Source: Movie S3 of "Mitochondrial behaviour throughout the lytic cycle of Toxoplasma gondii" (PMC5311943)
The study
The authors image the single mitochondrion of Toxoplasma gondii tachyzoites, inside and outside human foreskin fibroblast host cells, and score its shape and position at successive stages of the parasite's lytic cycle.

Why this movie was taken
It is the gliding assay. Tachyzoites (RH-based F3 line) carry YFP on the endogenous mitochondrial protein TGME49_215430 (215430-YFP), which marks the periphery of the mitochondrion. Parasites were freshly released from host cells mechanically (scraping and needle pass), placed at 4 °C on a poly-L-lysine-coated glass-bottom dish, then shifted to 37 °C on a DeltaVision microscope to induce gliding. No drug is described. Left panel: brightfield merged with 215430-YFP in green; right panel: apparently the 215430-YFP signal alone in greyscale. The methods give one image every 7 s for 10 min; the file has only about 20 distinct frames, so the exact span shown is unsure. Frames were aligned to correct for drift. The first and last frames show no clock or scale bar.

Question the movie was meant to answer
Which extracellular parasites move, how do they move, and what does the mitochondrion look like in each of them over time?

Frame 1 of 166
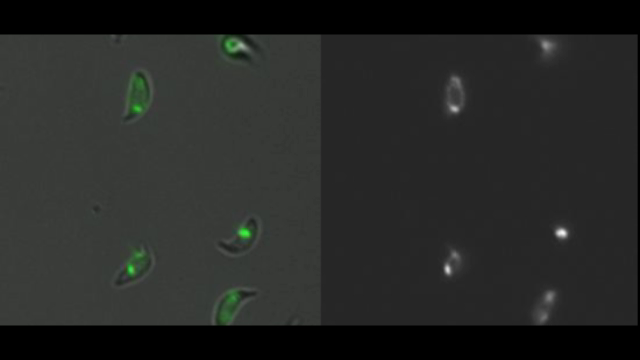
Each crescent-shaped cell is a freshly released Toxoplasma tachyzoite, which must glide to reach and invade a new host cell. From other work, its apical micronemes secrete adhesins such as MIC2, and actin with myosin A, anchored on the inner membrane complex beneath the plasma membrane, drives these rearward so the cell moves apical end first, in circles, helices or upright twirls. Cooling holds this machinery back and warming to 37 °C lets it run, so the experiment asks who glides and with which mitochondrion. Each parasite has only one, outlined here by 215430-YFP. Inside host cells it is typically a lasso pressed along the periphery; outside, it often retracts into sperm-like or collapsed forms, probably through lost contact with the pellicle.

The population is already mixed. The upper parasite keeps an open lasso along most of its body, with a YFP-rich thickening near its more tapered end. The lower-left one has a smaller, uneven loop with a dense mass on one side, perhaps partly retracted. Its neighbour to the right has condensed its YFP signal into one compact spot, consistent with collapse. The two parasites cut off at the field edges are too blurred to classify. Motility cannot be judged from one frame.

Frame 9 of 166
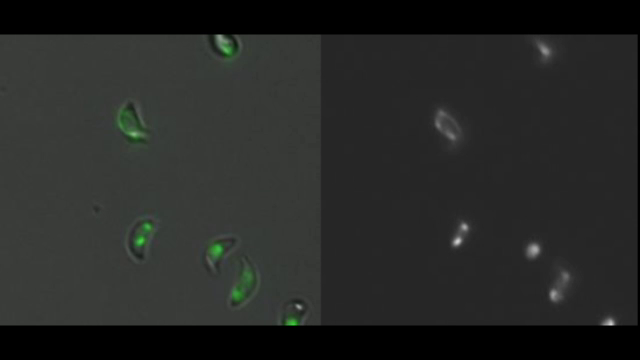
The tachyzoites are gliding, so their motor machinery is running. The four main parasites have shifted by roughly half a body length in different directions, the upper one and the lower-left one toward each other, which residual drift could not produce. Each crescent now bends the opposite way, which suggests that the bodies rolled as they advanced. That fits helical gliding, in which adhesins drawn rearward along a spiral path turn the curved cell over, but two widely spaced positions cannot exclude a pivot or twirl. The upper-edge parasite does something else: its YFP-rich end stays where it was while its free, YFP-poor end now points nearly the opposite way, so it has pivoted about one end.

Mitochondrial shape does not decide who moves. The upper parasite carries its open lasso along intact, and its neighbour with the compact YFP mass moves too. In the lower-left parasite the loop now appears as two dense lobes joined by a faint bridge, probably the same loop seen edge-on after rolling rather than fresh retraction. The parasite formerly cut off below now shows an uneven, two-lobed mitochondrion, and another has entered at the lower edge.

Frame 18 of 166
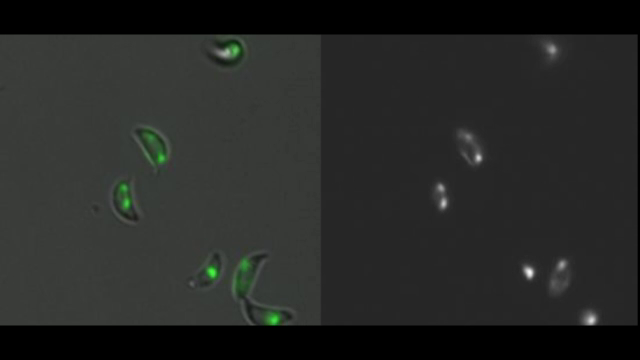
The gliding motors keep running, and helical gliding is now better supported. The two upper parasites go on approaching each other, each about half to three-quarters of a body length further. The upper parasite, the one with compact YFP and its right-hand neighbour have again reversed the side toward which they curve, as expected if each body rolls as adhesins are drawn rearward along a spiral. The neighbour flips with little net advance. The parasite at the upper edge keeps its YFP-rich end nearly in place while its free, raised end swings on by roughly another sixth of a turn. That fits twirling, in which other work has the parasite upright on its posterior end [PMC3906025].

This rolling offers several views of each mitochondrion. The right-hand parasite, described earlier as two-lobed, has an open loop with one dense lobe, so that view was misleading. In the lower-left cell a faint ring now joins the lobes, supporting an intact loop. The compact mitochondrion stays compact through the turn, strengthening the case for genuine collapse, while its owner still moves. The parasite at the lower edge now lies flat, also with compact YFP, touching its neighbour.

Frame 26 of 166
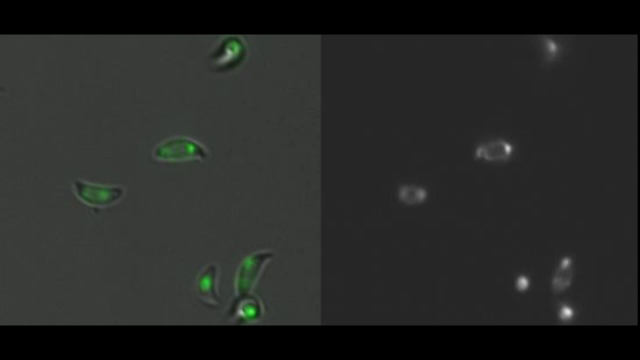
The two upper tachyzoites glide on but have changed heading: instead of converging, they now separate, each about half a body length from its last position and swung from a steep to a nearly horizontal orientation. Both turned counterclockwise in this view, and the upper one still leads with its tapered end, so each seems to follow a curved route rather than a straight one. Their crescents do not reverse this time.

The compact-mitochondrion parasite advances only about a quarter of a body length, but its crescent does reverse, so it has probably rolled again. At the upper edge the free end keeps swinging the same way about the YFP-rich end, as a continuing twirl would.

The lower-edge parasite has tipped from flat to nearly upright beside its neighbour, perhaps entering a twirl, though rotation is not shown. That neighbour barely moves and keeps its curvature, so its flipping has paused.

The lower-left mitochondrion now faces us as a complete ring, confirming an intact loop. Its dimmer lobes probably reflect a new viewing angle or focus, not lost YFP. The upper lasso survives the turn with its dense thickening at the same end. The compact mitochondrion is round after its owner rolls, further supporting collapse.

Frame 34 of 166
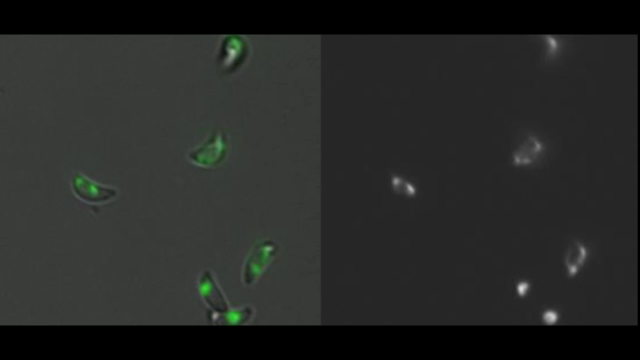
Gliding continues, but the parasites are now doing different things. The upper tachyzoite advances about half a body length and its crescent flips from one side to the other, repeating the roll-with-advance of helical gliding. The right-hand parasite resumes travel with its tapered tip in front, about a third of a body length, pulling clear of the lower-edge cell. That cell has dropped from upright to flat, so sustained twirling was not established there; it may be one phase of a flip. The lower-left parasite mostly reorients, with little advance. At the upper edge, the tilted parasite stays put while its projecting end swings a small step further in the same direction as before, which favours a twirl about an attached end, probably where adhesins grip the dish.

The right-hand mitochondrion now shows an open loop, with brightest signal at both ends rather than mainly near the tapered tip, probably through changed tilt and focus. The lower-left ring again looks narrow and two-lobed, as expected from a partial roll. Both compact mitochondria remain compact as their owners turn, so collapse does not prevent movement.

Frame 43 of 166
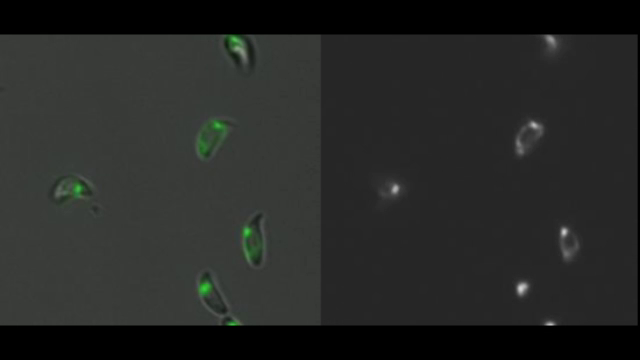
The gliding motors still run in most parasites, though not in all of them. The right-hand tachyzoite advances a little over a third of a body length with its slender tip in front, as expected if that tip is the apical end. The lower-left parasite travels a similar distance and its crescent flips over, matching the roll-with-advance of helical gliding; debris beside it stays put, so this is not drift. The upper parasite shifts less, flips and bends its route further counterclockwise, so rolling and a curved path go together. At the upper edge, the free end swings to the other side while the YFP-rich end stays in place. It has now gone most of the way round in small steps in one direction, so this is a slow twirl rather than back-and-forth pivoting. The compact-mitochondrion parasite pauses as its lower neighbour moves largely out of view.

Both right-side lassos now face us as open loops. The right-hand one's densest lobe again lies near the leading tip, where it was before the last view; because the same tapered tip has led throughout, the loop probably has a dense region at each end and rolling brings one or the other into focus. The lower-left loop shows one dense lobe and a faint arc, probably because the body is tilted, so collapse should not be inferred.

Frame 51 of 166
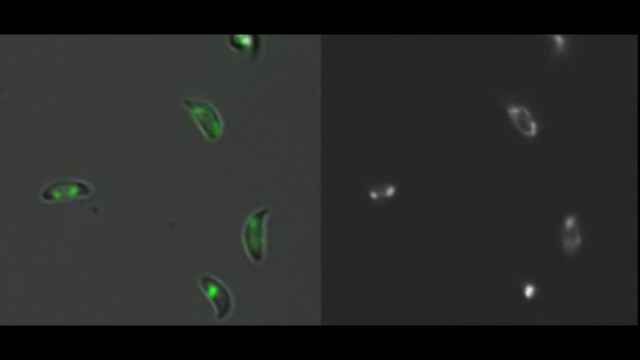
The tachyzoites keep rolling, but advance varies from cell to cell. The upper parasite moves less than half a body length toward its tapered end as that end swings across and the crescent reverses, consistent with one more helical turn. The compact-mitochondrion parasite ends its pause: its curvature flips with almost no net travel, so rotation and progress can be separated, perhaps when grip on the dish is poor or one end stays attached. The right-hand parasite creeps only slightly tip-first. The lower-left one settles flat almost in place, and the upper-edge cell shows less of its body, either tipping upright or leaving the field. The lower neighbour has left view.

The lower-left mitochondrion again shows two lobes with a faint bridge, a view that has alternated with the ring, which supports tilt over collapse. The upper lasso remains open through the flip, and the collapsed spot stays condensed. The right-hand loop is blurred and dimmer, probably from tilt or focus, with its dense lobe still toward the tapered end.

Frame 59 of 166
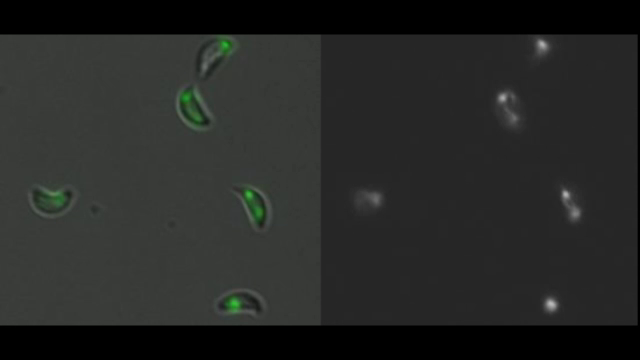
Gliding picks up again in several parasites. The right-hand tachyzoite covers a little over half a body length with its slender tip leading, and its crescent flips sides, the strongest roll-with-advance since its earlier creep. The upper and lower-left parasites also reverse curvature but advance less than half a body length, while the debris stays put. The compact-mitochondrion parasite shifts about half a body length and swings nearly horizontal with no clear flip, so it may be following a curved path or pivoting.

The upper-edge parasite has dropped from tilted to flat and come further into view, so it was not leaving. Its end now meets the upper parasite's tip, which looks like a chance contact. Its YFP is concentrated near the far end, perhaps a retracted mitochondrion.

The right-hand loop has narrowed to two lobes joined by thin strands, and the lower-left one has broadened into a blurred ring. Both fit loops rolling with their cells. The collapsed spot remains compact as its owner travels.

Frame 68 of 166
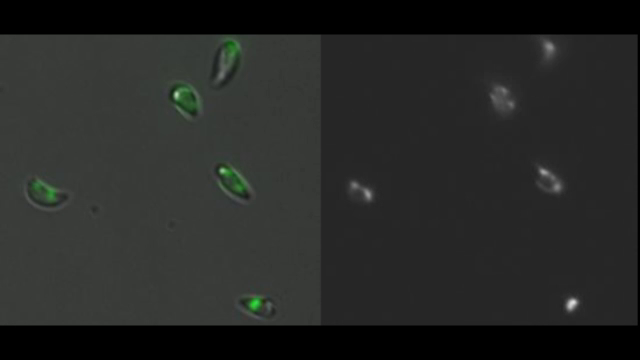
The right-hand tachyzoite keeps its gliding motor engaged and advances about 0.6 of a body length, again slender tip first, the longest step of any parasite here. Its heading veers counterclockwise, so its route curves as the others' do. It has lost its obvious crescent and looks nearly straight, the view expected partway through a roll, when the curved body bends toward or away from us; this supports helical gliding over a flat pivot. Its lasso has opened from two lobes into a broad loop, dense at both ends with one fainter side, as the same roll would produce.

The upper parasite looks shorter and blunter with little advance, so it is probably tilted or rolling in place, and its loop remains open with several YFP-rich patches. The upper-edge cell has separated from it, supporting a brief chance contact, and its YFP stays concentrated at the far end. The lower-left parasite mostly reorients, its loop again two-lobed. The compact-mitochondrion parasite moves roughly a third of a body length and foreshortens, its YFP still condensed.

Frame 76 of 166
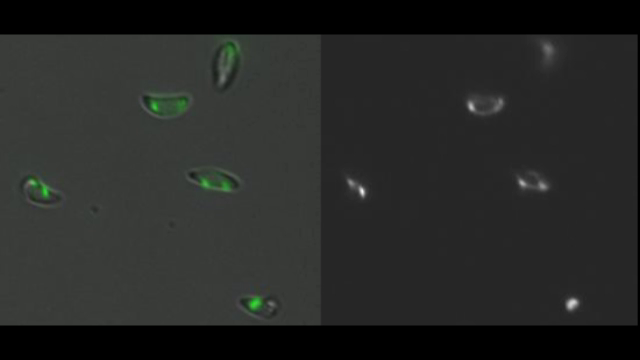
The upper tachyzoite comes back down onto its side and moves on, shifting a little under half a body length, while the debris stays put. Its full crescent is visible again, so the short, blunt outline before was a tilted stage of the movement and not a change in cell shape. Its lasso now follows the convex edge, brightest at both ends, with a faint concave side; the earlier patches were probably the same loop viewed obliquely.

The right-hand parasite advances about a third of a body length, tip first, and swings toward horizontal. The fainter side of its loop has switched flanks while the dense lobes remain at both ends, as expected if the cell rolled with its mitochondrion intact.

The lower-left cell barely moves, and its loop narrows to two joined lobes, again probably edge-on. The upper-edge cell turns slightly in place, its YFP fainter and blurred, probably out of focus. The compact-mitochondrion parasite pauses with its spot unchanged; because it moved earlier with the same spot, collapse alone does not explain the pause.

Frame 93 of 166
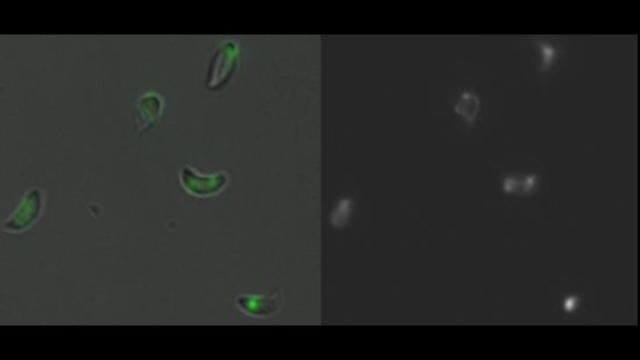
The lower-left tachyzoite breaks its pause abruptly, staying in place through the first half of this interval and then covering about half a body length while swinging roughly a quarter turn. Such stop-and-go movement would fit adhesions that hold and then release while the motor keeps pulling, though adhesion itself is not visible. Its two sharp YFP lobes become one dim, diffuse patch, probably because the loop rolled out of focus; collapse should give a compact, bright spot instead.

The upper parasite turns and then tips up, leaving a rounded body with a faint, defocused tail. Its mitochondrion now shows as a thin, complete ring, so the lasso survives another tilt. The total 215430-YFP signal of this cell also falls by about 40% in the second half of the interval, while the right-hand and collapsed-mitochondrion cells change little. Earlier tilts redistributed its signal without reducing the total, so tilt or focus alone does not explain the loss well; the cell may be damaged or its YFP quenched, but nothing here reports which. The right-hand parasite regains its crescent early, as expected after the straight, mid-roll view, then only creeps tip first, its loop blurred into two lobes. The upper-edge cell pivots slightly. The collapsed spot persists as its owner stays almost in place and its far end fades, probably lifting from the focal plane.

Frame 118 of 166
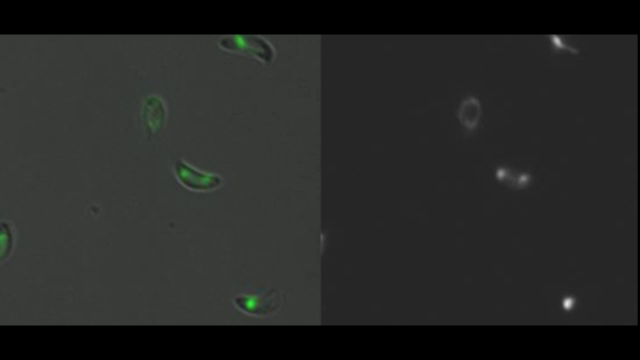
Gliding is now intermittent: two tachyzoites change position while the others mostly hold still. The lower-left parasite keeps going after its pause, crossing the field edge early and then turning along it. Its YFP briefly looks like one bright spot and then a thin strip along the body. This fits a dense lobe of the loop seen in a partly cropped, turning cell, so collapse is not established.

The upper-edge parasite stays put until late, then swings roughly a quarter turn. Its YFP-rich end moves least while the other end sweeps around, again favouring a pivot about an attached end. Its mitochondrion now shows as a bright head with a thin tail, resembling the sperm-like retracted form suspected earlier.

The upper parasite stays tilted nearly in place, its thin ring intact. Its total YFP slips a little further and then holds at about half its former level, so the earlier drop was lasting and its arrest may mean it is no longer healthy, although YFP alone cannot show that. The right-hand parasite creeps tip first; its loop blurs, then sharpens into two joined lobes, probably through tilt or focus. The collapsed-mitochondrion cell does not move.

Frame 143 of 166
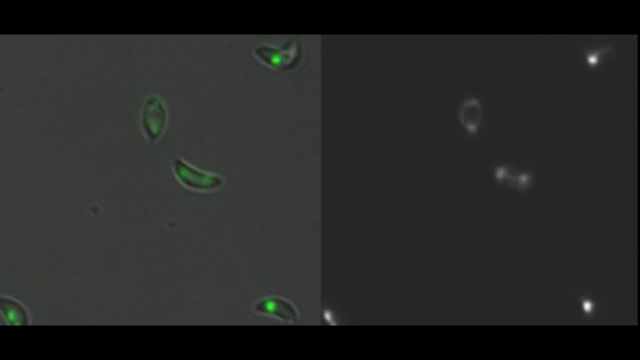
Gliding resumes in the two loop-free cells, those with condensed mitochondria. After a long hold, the upper-edge parasite abruptly covers about two-thirds of a body length late in the interval and its crescent reverses, matching one helical turn. Its YFP-rich end travels too, so the attached-end pivot suggested earlier does not explain this step. Its mitochondrion remains a bright head with a faint tail, supporting the sperm-like form. The collapsed-mitochondrion parasite first brings its blurred end down flat, then flips and advances roughly a third of a body length, its YFP-poor end leading. Neither condensed form prevents propulsion.

The lower-left parasite continues along the field edge by about one body length and comes back into view with a bright lobe and a thin strip of YFP.

The two open-loop cells in full view hardly travel. The upper one's tapered end sharpens and its dense lobe reappears there. The right-hand loop blurs and recovers in place; the collapsed spot softens with it while the total YFP of each stays nearly constant, so this is focus and not remodelling.

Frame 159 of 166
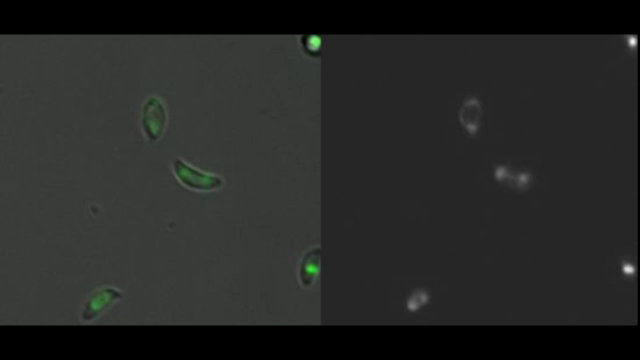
Gliding now separates the population into travellers and resting cells. The lower-left parasite covers a little under two body lengths along and then back in from the field edge, about half in each half of the interval, ending with its tapered tip pointing along its route. Its path has now bent counterclockwise through most of a circle and brought it back to within about one body length of where it began. Its mitochondrion, back in view, is a small, uneven loop with dense lobes, so the earlier spot and strip were partial views, not collapse.

The collapsed-mitochondrion parasite glides roughly one body length, faster in the second half, its YFP-poor end leading. It too turns steadily counterclockwise without a clear crescent flip. Other work describes circular gliding as a counterclockwise path with the cell lying on its side [PMC3906025], which this stretch resembles, although a full roll could have occurred unseen. Its spot stays condensed in the trailing half.

The sperm-like parasite largely leaves the field, then partly reappears rounded, probably tilted upright; its tail cannot be judged there.

Both other open-loop cells stay still, loops unchanged. Since loop-bearing and condensed cells alike are travelling, mitochondrial shape still does not predict who moves; uneven adhesion or secretion could.

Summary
Toxoplasma tachyzoites glide when actin and myosin A, working beneath the plasma membrane, drag secreted adhesins rearward (known from other work). The file holds 20 distinct images; at the stated 7 s interval they span about 2.2 min, and half a body length per image would be roughly 0.5 µm/s for a 7 µm cell, near the 0.58 µm/s mean measured in 3D [PMC3906025]. From frame 9, the parasites shifted and their crescents repeatedly reversed, as expected from rolling. Their routes also curved, always counterclockwise in this view: the upper cell closed a loop by about frame 93, the lower-left cell nearly closed a larger one by 159, and the right-hand and collapsed-mitochondrion cells traced partial ones. The upper-edge cell turned almost once about its YFP-rich end between frames 1 and 51, then lay down. Gliding became intermittent from about frame 93: the upper cell stopped, having lost about half its YFP signal, and the right-hand cell slowed to a creep. The upper-edge and collapsed-mitochondrion cells resumed by frame 143. Each parasite kept its mitochondrial form. Lassos alternated between rings and paired lobes as cells rolled, so most apparent remodelling was viewing angle or focus.

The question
All five main parasites moved, by roll-with-advance (frames 9, 18, 34, 59), along counterclockwise curved or circular routes (1–93; 1–159), and by a slow twirl (1–51). Three carried lassos that persisted: the upper (1, 26, 159), right-hand (26, 68) and lower-left (26, 159) cells. One had a collapsed spot, and the upper-edge cell a probable sperm-like form (118, 143). All three forms therefore permit gliding. Too few cells, sparse sampling, single-plane focus and cropping prevent comparing speeds between forms. Identity of the compact-mitochondrion cells near frames 26–51 is likely but unproven.

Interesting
First, rolling accompanies a circular route. In other work circular gliding is counterclockwise with the cell on its side, helical gliding combines clockwise arcs with a roll, and twirling is clockwise [PMC3906025]. Rolling on curved arcs and the twirl would match helical gliding and twirling if this view is mirrored, which is not stated. Confidence in the routes is high, in the mode moderate. Faster imaging with a known viewing side would settle it.

Second, lassos turn with their rolling cells without obvious breakage (26, 68, 159). LMF1–IMC10 tethers between mitochondrion and pellicle [PMC9845740] might hold them. I am fairly confident that loops persist, but not of the cause. Fast three-dimensional imaging of gliding parasites lacking LMF1 would test this.

Third, the upper cell's YFP halves abruptly between frames 84 and 101 and stays low as it stops, although earlier tilts left its total unchanged. Damage, YFP quenching or some optical effect are guesses; a second mitochondrial marker and a viability dye would distinguish them. Other cells pause and restart independently, and the collapsed-mitochondrion cell still travels, which fits motility running mostly on glycolytic ATP [PMC2563030], though nothing here reports ATP.

